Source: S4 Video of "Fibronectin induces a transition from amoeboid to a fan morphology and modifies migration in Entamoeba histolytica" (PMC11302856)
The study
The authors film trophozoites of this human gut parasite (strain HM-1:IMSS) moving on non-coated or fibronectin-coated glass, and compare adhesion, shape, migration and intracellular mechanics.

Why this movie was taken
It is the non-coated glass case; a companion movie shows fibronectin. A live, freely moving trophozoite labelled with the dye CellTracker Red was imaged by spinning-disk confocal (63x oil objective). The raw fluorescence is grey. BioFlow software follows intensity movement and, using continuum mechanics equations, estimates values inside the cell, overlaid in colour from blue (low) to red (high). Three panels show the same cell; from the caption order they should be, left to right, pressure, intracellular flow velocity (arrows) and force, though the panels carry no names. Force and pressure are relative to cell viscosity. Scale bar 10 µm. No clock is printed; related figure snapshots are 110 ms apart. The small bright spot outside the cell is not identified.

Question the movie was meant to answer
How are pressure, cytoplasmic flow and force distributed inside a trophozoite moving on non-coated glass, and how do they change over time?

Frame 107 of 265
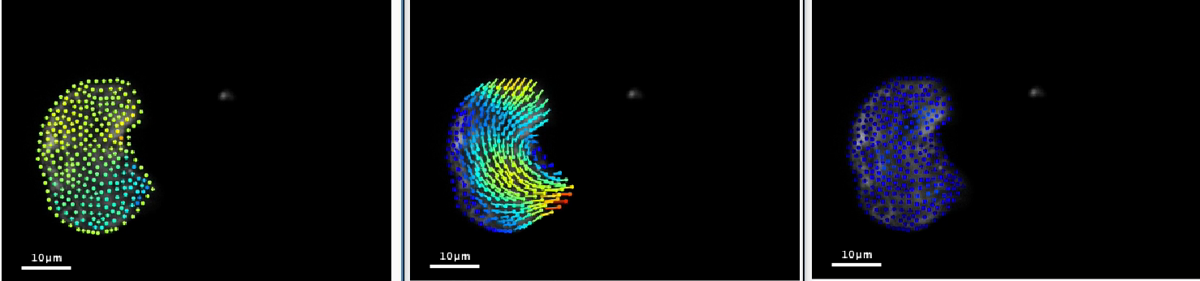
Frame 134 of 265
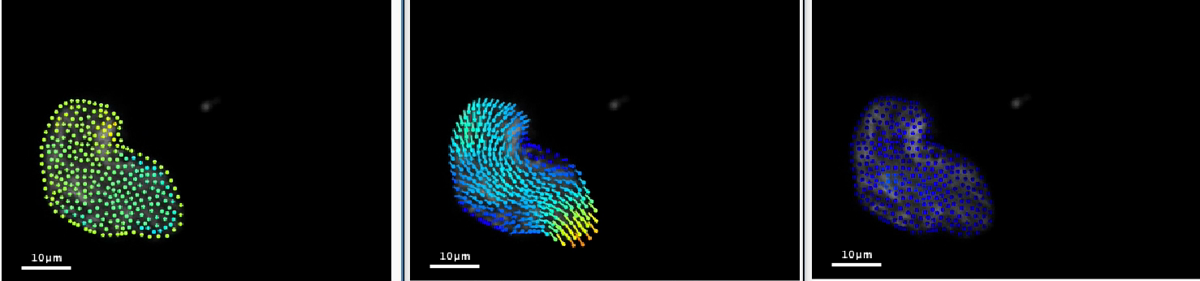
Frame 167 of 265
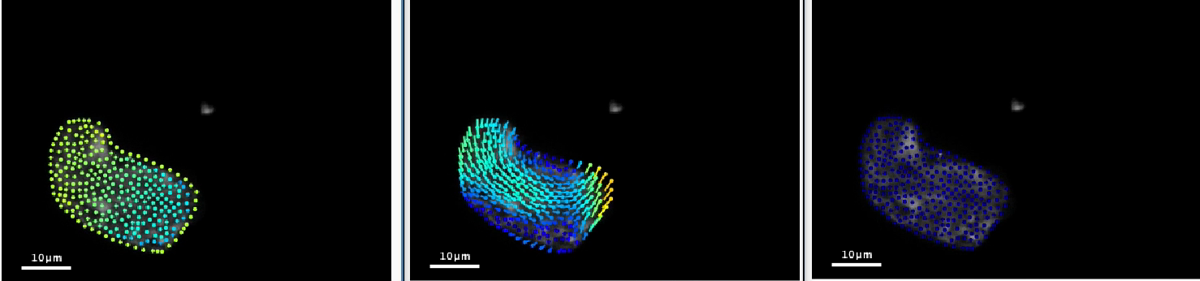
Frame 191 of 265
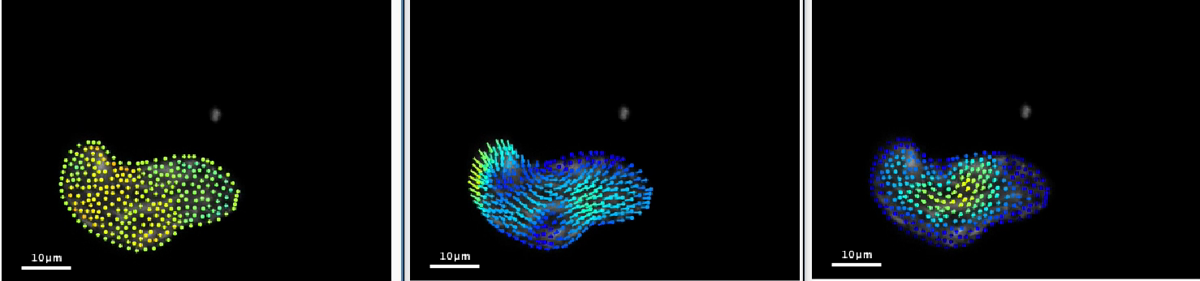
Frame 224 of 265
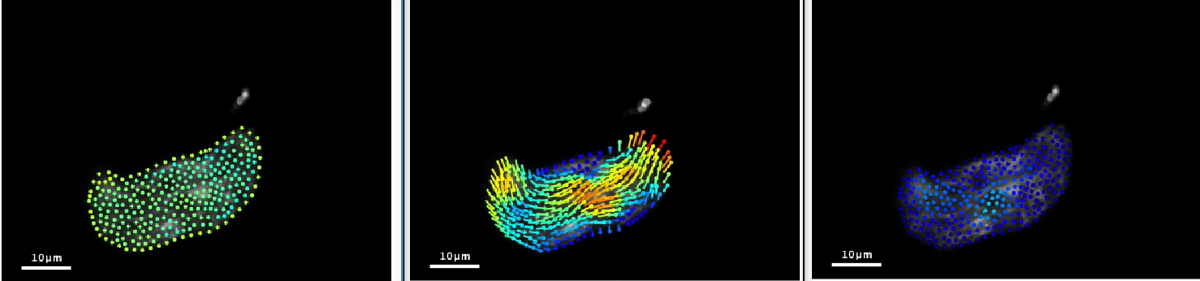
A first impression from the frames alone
Rear retraction continues through a front stall, and the shoulder opens before the rear speeds up. Seen, as recorded in the notes: the rear keeps drawing in while the flank lobe is nearly still, sectioned area falls by about 7%, and rear retraction quickens only after shoulder outflow begins. Inference: displaced endoplasm may be stored by thickening outside the section, and local yielding at the front may release it. This would make the front the switch and the rear a sustained pump.

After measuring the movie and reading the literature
Amoeba's back keeps retracting through a front stall
When one crawling Entamoeba cell briefly stopped extending its front, its rear kept drawing in more slowly and the imaged slice shrank about 7%; the rear sped up again a second or so after a new part of the front opened, but this order did not hold later in the same cell's recording, so it does not show that the front controls the rear.

The tests that would settle this, cell volume during the stall and local weakening of the front, cannot be run on these movies. The one that can, whether the front leads the rear across events, came out mostly against the first reader. What remains is one episode in one cell.

The episode is real. Frames 134-179 hold about twelve images, roughly 1 s apart if Fig 7D's times are applied to what appears to be the same cell. Section area falls about 7% in both panels and 5-7% by raw fluorescence. The shoulder nearly stops, then gains 149, 314, 516 and 573 px² per state from f159; rear loss rises clearly only from f171, one to three images after shoulder outflow.

Two details differ from the report. The rear is not steady: its loss falls from about 424 to about 270 during the stall, and the later speed-up only restores the earlier rate. The flank lobe is not still; it keeps gaining 120-178 until about f155. BioFlow's rear-speed colour also begins to recover before the shoulder moves.

Counts: rear loss continued, reduced, in 10 of 10 detected front slow-downs, some counted in both S4 and S3. Section loss of 6% or more accompanied only 1 of 3 in S4 and 3 of 7 in S3, one doubtful. Rear loss peaked after front gain in 3 of 3 S4 events but in 1 of 7 in S3, none of the four beyond S4's end, and not in the matching S3 event. In favour, the S3 loss minimum never preceded the gain minimum (7 of 7); in S4 it did in 2 of 3. Correlation gives a 1-2 image front lead in S4, weaker in the overlapping part of S3 and absent afterwards; the fibronectin cell shows no consistent lead. A strong negative correlation at -4 states suggests oscillation could create the lag.

The likely account is an ordinary protrusion cycle in one plane: a lobe runs down, cytoplasm leaves the section, a new outlet opens, retraction recovers. Storage above the plane and cortex yielding are untested; tilt or rear lift-off would look the same.

The source paper pictures this cell (Fig 7D) and, later, its flow (Fig 8A), but reports no stall, area trace or front/rear timing. The 2017 BioFlow paper on this species already reports pressure before velocity before force, later rear retraction, out-of-plane flow and area change without volume change. New here is only a measured instance. Front gating is neither demonstrated nor excluded.

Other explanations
(a) Front switch with sustained rear pump (first reader). Needed tests: volume imaging and cortex perturbation (cannot be run here), and lead across events (run; mostly against). FOR: this episode; S4 gain leads loss by 1-2 states (r 0.52-0.56; p about 0.01, asymmetry p 0.046); loss peak after gain peak in 3 of 3 S4 stalls; S3 loss minimum not before gain minimum in 7 of 7. AGAINST: S3 peaks 1 of 7, and 0 of 4 after S4; no lead in later S3 or S5; S4 loss minimum precedes gain minimum in 2 of 3; S4 detrended correlation is also -0.69 at -4 states, so an oscillation may explain the lag; rear not sustained. About 0.08.
(b) Pressure/rear drives the opening. FOR: rear-minus-front pressure colour index 0.20 (f146) to 0.33-0.36 (f151-159) before outflow. AGAINST: 0.20 at f163; noisy, model-derived. About 0.2, compatible with the main account.
(c) Focus drift, tilt or rear lift-off shrinks the slice. FOR: single plane, grey does not rise. AGAINST: internal texture stays sharp, not decisive. About 0.25 as contributor.
(d) Outline omits dim hyaline fronts. FOR: halos. AGAINST: raw edges show the same fall. About 0.07 as sole cause.

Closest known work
Nearest: PMC5569094 (BioFlow, Sci Rep 2017; opened), same species and method. SAME: pressure builds then drops (suggesting cortex breakage); pressure leads velocity by 1.1 s and velocity leads force by 0.9 s (n = 10 cells); rear retraction with raised force after flow stabilises; material leaves the plane at the rear and enters at the front; visible area can change without volume change. LEFT AS NEW: only a measured single stall in which the rear edge slows but does not stop, with a 5-7% section loss.
PMC5863766 (Dictyostelium, 2018; opened in part): front-first with delayed rear in attractant, rear-first in repellent; different organism and stimulus, blebs not studied.
PMC9986612 (Amoeba proteus light-sheet; opened in part): pressure-driven locomotion, membrane flow; no stall timing in the passages read.
Not opened, abstracts only: PMC4598863 (contractile rear cortex), PMC5532237 (bleb site selection), PMC3989058 (bleb review).

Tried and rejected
First segmentation clipped at y = 250, redone. Checks ended in script errors and were rerun. S3 yellow-outline masks failed in many frames; a second S3 version was jittery and missed the S4 lead in the overlap, so its null was not counted; the windowed version recovers it weakly and was used for event counts, but its peak order for this same episode disagrees with S4, so S3 timing is weak evidence in either direction. Panel-edge clipping checked: canvas continues below the cell. Contours best fit the same-state raw image (IoU 0.932 vs 0.925 at -1, 0.900 at +1); a sub-state overlay lag is not excluded. Frames 231-232 are a loop/reset, excluded.

